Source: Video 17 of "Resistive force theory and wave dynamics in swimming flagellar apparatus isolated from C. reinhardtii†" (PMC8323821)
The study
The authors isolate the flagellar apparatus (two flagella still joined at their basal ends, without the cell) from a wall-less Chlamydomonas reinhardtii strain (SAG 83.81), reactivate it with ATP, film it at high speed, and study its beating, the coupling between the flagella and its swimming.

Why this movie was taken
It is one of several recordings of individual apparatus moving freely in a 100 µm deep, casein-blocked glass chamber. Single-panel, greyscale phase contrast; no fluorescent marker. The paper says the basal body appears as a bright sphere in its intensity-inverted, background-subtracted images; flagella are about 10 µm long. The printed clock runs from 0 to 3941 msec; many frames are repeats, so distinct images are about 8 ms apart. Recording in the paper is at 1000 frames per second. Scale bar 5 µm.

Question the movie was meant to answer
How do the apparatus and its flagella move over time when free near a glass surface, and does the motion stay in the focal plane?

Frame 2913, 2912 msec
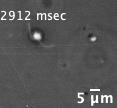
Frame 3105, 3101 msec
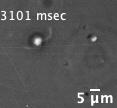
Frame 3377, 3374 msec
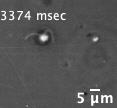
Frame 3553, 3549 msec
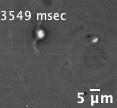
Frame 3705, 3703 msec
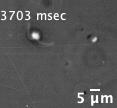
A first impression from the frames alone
The quiet flagellum changes from a smooth arc to an L-shaped kink within about 14 msec, apparently in step with its partner's beat. In the frames, the quiet flagellum is a shallow, smooth arc when the active one trails beside the sphere (2912, 3703). About 14 msec later, when the active one has looped at its base (2926, 3717), the quiet one leaves the sphere almost straight and then bends sharply part way out. The same pair of shapes appears about 21 beats apart, so it is probably beat-locked. By eye the base turns back further than the tip (roughly 35-40 versus 15-20 degrees), which weakens the earlier statement that base and tip swing equally. A flexible rod driven at its base should lag at its tip, and passive axonemes are known to resist both bending and interdoublet shear. The localised bend is the unexplained part: it could be a weak region, a counterbend from elastic links, or a small active response. If passive, the movie contains a built-in stiffness measurement of a reactivated but non-beating axoneme.

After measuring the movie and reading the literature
Idle flagellum swings with its partner, barely flexing
In one recording, the non-beating flagellum of an isolated algal flagella pair is swung once per beat by its partner and on average keeps its curved shape, flexing only slightly; a sharp kink repeated every beat was not found, though occasional irregular kinks cannot be excluded.

An isolated pair of algal flagella spins near the glass while only one flagellum beats. The first reader saw the idle one change from a smooth arc to an L-shaped kink within 14 ms and proposed a beat-locked local bend.

The named frames do look like that, but L-like shapes also occur 28 and 35 ms before them, not always at the same beat phase. I aligned 564 frames to the sphere and its slow rotation and assigned beat phase from the sphere's wobble. Over 106 beats of one apparatus, at 26.7 Hz, the idle flagellum swings in lockstep with the sphere (locking 0.99).

Averaged by phase, it is a curved arc with no fixed kink. Its tangent swings by 14.4 deg near the base and 10.6 deg near the tip, much more evenly than judged by eye. A small flexing remains: total bend is 9 deg greater, and proximal curvature 0.05 per um greater, at the kink phase. But peak curvature rises in only 43% of 63 matching frame pairs, and in one of the reader's two. A planted kink would have been seen.

Two results limit this. Single-frame proximal curvature scatters as much as in the planted-kink control and more than in the rigid control, so irregular kinks remain possible. And the flexing passes its shuffle limit in only 1 of 8 lab orientations, the one holding the key frames, so stripes or tilt may contribute. The angle swing passes in all eight.

Is it passive? Probably, but this is inferred: no chemically stopped control or full-speed original exists here. Rigid rotation leaves 1.85 deg rms; the best elastic model with shear links leaves 1.50, and shear-free rods of the same drag do worse than rigid. The movie therefore cannot measure stiffness. The outer part leads by 10-17 deg, where a simple driven rod should lag; tracing bias explains up to 9 deg at the tip.

In s013, the other movie measured, a nearly straight idle flagellum is driven at its partner's 37.5 Hz, amplitude falling from 7.0 to 2.2 deg with a 36 deg tip lag. That fits a passive filament, but not a near-rigid one, so near-rigidity is claimed for the main movie only.

The source paper mentions apparatus with one inactive flagellum and static curvature of beating ones. I found no trace of an idle flagellum there. Near-rigid behaviour is expected from the shortness of these axonemes (PMC4924999). A modest new case of known mechanics.

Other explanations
Not mutually exclusive; percentages are for each as the main cause of the small flexing.
1. Passive filament with interdoublet shear links. For: best fit, gives a small outer lead. Against: gain of 0.35 deg rms is within tracing bias; flow from the active flagellum not modelled. About 30%.
2. Halo, stripe or tracing bias. For: base in the dark ring; rigid control gives up to 9 deg false tip lead; proximal modulation passes its shuffle limit in only 1 of 8 orientations. Against: amplitude fall is absent in the rigid control; pooled change has a confidence interval clear of zero. About 30%.
3. Out-of-plane tilt changing the projected bend. Untested. About 15%.
4. Weak active response. For: outer part leads; the paper allows 'very low' activity. Against: modulation of 0.02-0.05 per um against up to about 1 in beating flagella, all locked to the partner. About 10%.
5. Weak region or hinge. Against: no fixed curvature peak in phase averages, planted kinks detected. For: scatter equals that of the planted kink, and averaging would blur a kink of variable place or timing. About 7%.

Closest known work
Nearest opened: PMC4924999 (passages): isolated beating Chlamydomonas axonemes have near-constant static curvature about pi/L and are short against the elasto-viscous length (26 um), so viscous bending is small. Same: curved, near-rigid expectation. Differs: axonemes beat. What is left as new is only the measured swing of an idle flagellum driven by its live partner.
PMC8323821 (source, opened in part): same preparation, mentions inactive partner, does not measure it.
Search hits only, not opened: PMC3973360 and PMC11098555 (two beating flagella), PMC5383814 (axoneme model with passive cross-linkers). From memory, not found with the tools: induced-bend stiffness and counterbends in Chlamydomonas flagella (Xu et al. 2016); Pelle et al. 2009 is cited in PMC4924999.

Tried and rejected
Kink repeated every beat: not found (planted-kink control). Irregular kinks: not rejected, scatter too high. Stripe or orientation artefact: rejected for the swing (8 of 8 sectors) but not for the flexing (1 of 8). Simple lagging rod: came out against in the main movie, for in s013. Stiffness measurement: not identifiable. s018-s020 as tests failed because they are simulations. A search for induced-bend stiffness papers gave nothing relevant; one last search was refused.

